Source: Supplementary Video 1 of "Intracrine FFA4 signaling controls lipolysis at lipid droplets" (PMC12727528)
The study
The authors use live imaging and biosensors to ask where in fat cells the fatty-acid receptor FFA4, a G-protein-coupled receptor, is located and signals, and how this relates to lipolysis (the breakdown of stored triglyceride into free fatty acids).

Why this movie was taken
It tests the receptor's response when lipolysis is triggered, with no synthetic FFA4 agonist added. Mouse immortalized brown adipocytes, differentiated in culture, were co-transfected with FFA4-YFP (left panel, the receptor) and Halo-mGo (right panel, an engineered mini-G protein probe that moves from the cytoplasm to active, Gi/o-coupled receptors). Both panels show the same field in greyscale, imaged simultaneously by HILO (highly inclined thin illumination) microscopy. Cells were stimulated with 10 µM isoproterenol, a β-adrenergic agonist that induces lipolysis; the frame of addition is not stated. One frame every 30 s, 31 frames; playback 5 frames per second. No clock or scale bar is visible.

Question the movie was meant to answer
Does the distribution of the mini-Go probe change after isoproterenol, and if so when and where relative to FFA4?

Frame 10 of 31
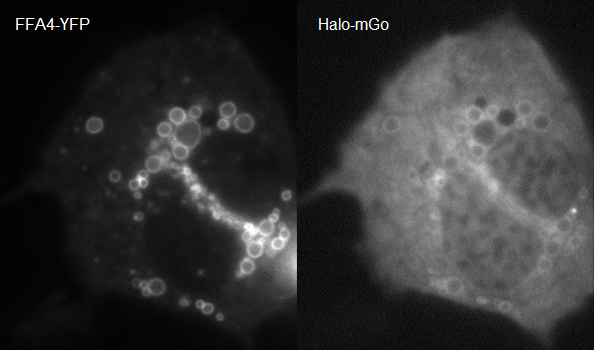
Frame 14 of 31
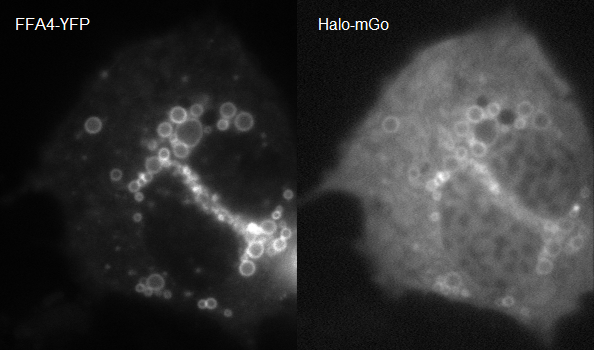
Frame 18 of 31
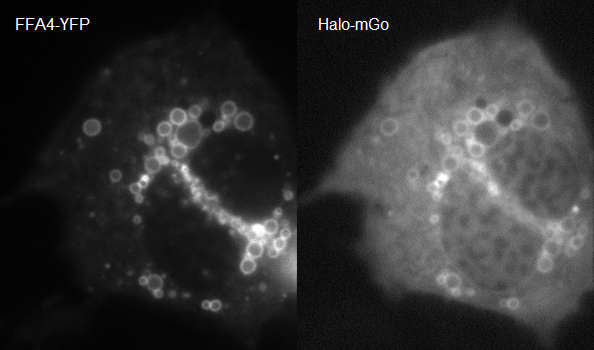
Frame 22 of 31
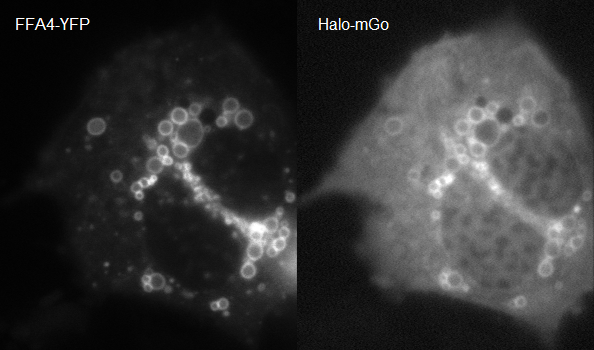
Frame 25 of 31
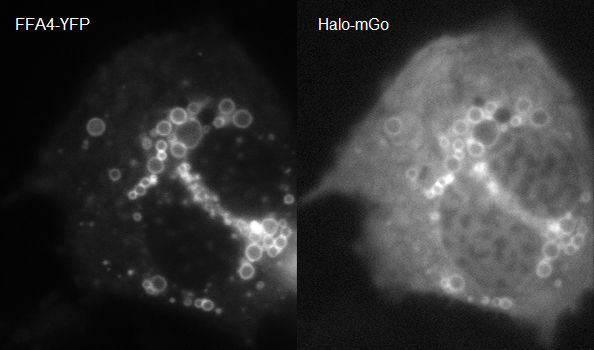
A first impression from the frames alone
Mini-Go recruitment does not scale with FFA4 amount: the receptor-richest membrane lags. Seen: the far end of the strip has the brightest FFA4, yet mini-Go rises earlier and stands out more in the small cluster and near end, while the far end keeps gaining late. Bleed-through from the receptor channel would give the opposite pattern. Inference: the fraction of active receptor differs between neighbouring membranes, perhaps through local lipase activity, droplet surface-to-volume ratio, receptor facing or maturity (a biosynthetic pool), or competition with endogenous G protein or arrestin. Uneven illumination and cytoplasmic thickness could contribute.

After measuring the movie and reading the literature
Receptor-richest spot responds strongly, if slowly
In one fat cell the spot with the most fatty-acid receptor ended with the largest gain of the activity probe of 23 spots followed; it reached half of its gain later than most, but a few receptor-poorer spots were as slow or slower, so receptor amount does not explain the lag.

Not testable here: a second cell, flat-field or focus correction, or a permeable-agonist movie. Everything below is one cell, and one receptor-richest body.

When lipolysis starts, fatty acids freed at droplets should switch on nearby FFA4 and draw the mini-Go probe onto it. The first reader thought the receptor-richest membrane, at the far end of a strip between two nuclei, lags and stands out less than a small cluster and the strip's near end, so that recruitment does not follow receptor amount.

The lag is real but not special. A regression that ignores diffuse cytoplasm makes the far end the last of nine boxes to reach half its rise, frame 18 against 9-12. Followed as a single body, however, it is outlasted by 4 of 24 others and tied by 2, and its late slope is matched by a droplet elsewhere.

The weak response is not there. Of 23 tracked bodies the far body has the fourth-largest early rise and the largest late rise; relative to baseline, the far-end region gains most of eight. It looks faint because its surroundings hold less probe at the outset. Over the cell, more FFA4 goes with more recruitment (rho 0.58 early, 0.49 late), and speed is unrelated to FFA4, although overlapping tiles did show a weak link.

The FFA4 panel has the same histogram in all frames sampled and is clipped in the far body, so receptor there is underestimated and cannot be followed in time. The body also grows more compact; that this feeds the late gain is inference. Bleed-through is not the main source, since droplets were dark in mini-Go while ringed in FFA4.

A side result: four granular strip bodies gained about half as much mini-Go per FFA4 as fifteen rings (0.17 against 0.37). A fifth strip body did not, one of the four overlaps the rings, and the groups were chosen afterwards. Thin cytoplasm between nuclei could produce it; membrane type as the cause is untested.

The paper pools all interior receptor, and its still of this cell shows only the upper droplets. Its TUG-891 stills show an amorphous mass brightest late while a ring responds at 2 minutes, weakly against local fatty-acid supply. Droplet heterogeneity and effector-receptor mismatch are known in other settings. Local lipase, receptor maturity and effector competition all remain untested.

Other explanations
(1) Lower or later occupancy in amorphous, non-droplet receptor pools, about 25%. FOR: 4 strip bodies at about half the ring ratio; in Extended Data Fig. 5a (three stills, one cell, TUG-891) a droplet ring lights at 2 min while an amorphous perinuclear mass is brightest at 30 min. AGAINST: a fifth strip body is normal (0.43), the amorphous far body itself ends at a normal ratio (0.35), and the strip sits in thin cytoplasm between nuclei with out-of-focus light; FFA4 in the TUG-891 mass also grows. The reader's own refuting test, the same lag under a permeable agonist, has only those stills; taken at face value they weigh against local fatty-acid supply.
(2) Local probe depletion or saturation at dense receptor, about 10%. FOR: weak fall of rise per FFA4 (rho -0.28 to -0.30). AGAINST: not significant; speed unrelated to FFA4 (rho 0.06).
(3) Local lipase or droplet-size control, about 5%. Not tested: no lipase label. Large and small rings overlap in ratio.

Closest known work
Nearest: PMC12727528 (source, opened): same cell and probe, interior pooled. Left as new: only the body-to-body comparison, in one cell. PMC4937419 (opened): droplet size classes, including brown fat, differ in proteins and attached ER, ATGL similar between CHO fractions; no receptor, no live signalling. PMC11548881 (opened): endogenous heterotrimers near-absent from ER and Golgi, variable between vesicles and not following receptor enrichment; different effector and compartment. PMC5949987 and PMC5585343 (abstracts only): mini-G probe method; late TSH-receptor response at the TGN. Ten searches (nine used) found no report of body-to-body differences in FFA4 activation; this covers titles and abstracts only.

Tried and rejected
Bleed-through: rejected as the main source. Misregistration: 1.3 px offset, corrected. Drift up to 6 px: body tracking. Box top-pixel contrast was distorted in the strip by dark nuclei as background; by that measure the far end is not low either (0.37 versus near end 0.29). Automated ring detection gave many false circles; not used. Grid tiles: FFA4 versus t50 rho 0.30, p=0.0006, but tiles overlap and several share the far end; with one value per body the link vanished (rho 0.02 and -0.05). Frame 3 is a shared transient brightening, left out of the baseline. Poorly tracked bodies (bottom, far small, cl_lower) were dropped from the final 23; two of these were slow, so dropping them flatters the lag rather than hiding it. Dividing by local mini-Go baseline leaves the far body's late ratio (31.2) within the ring range (29.7-76.9) though at its low end.

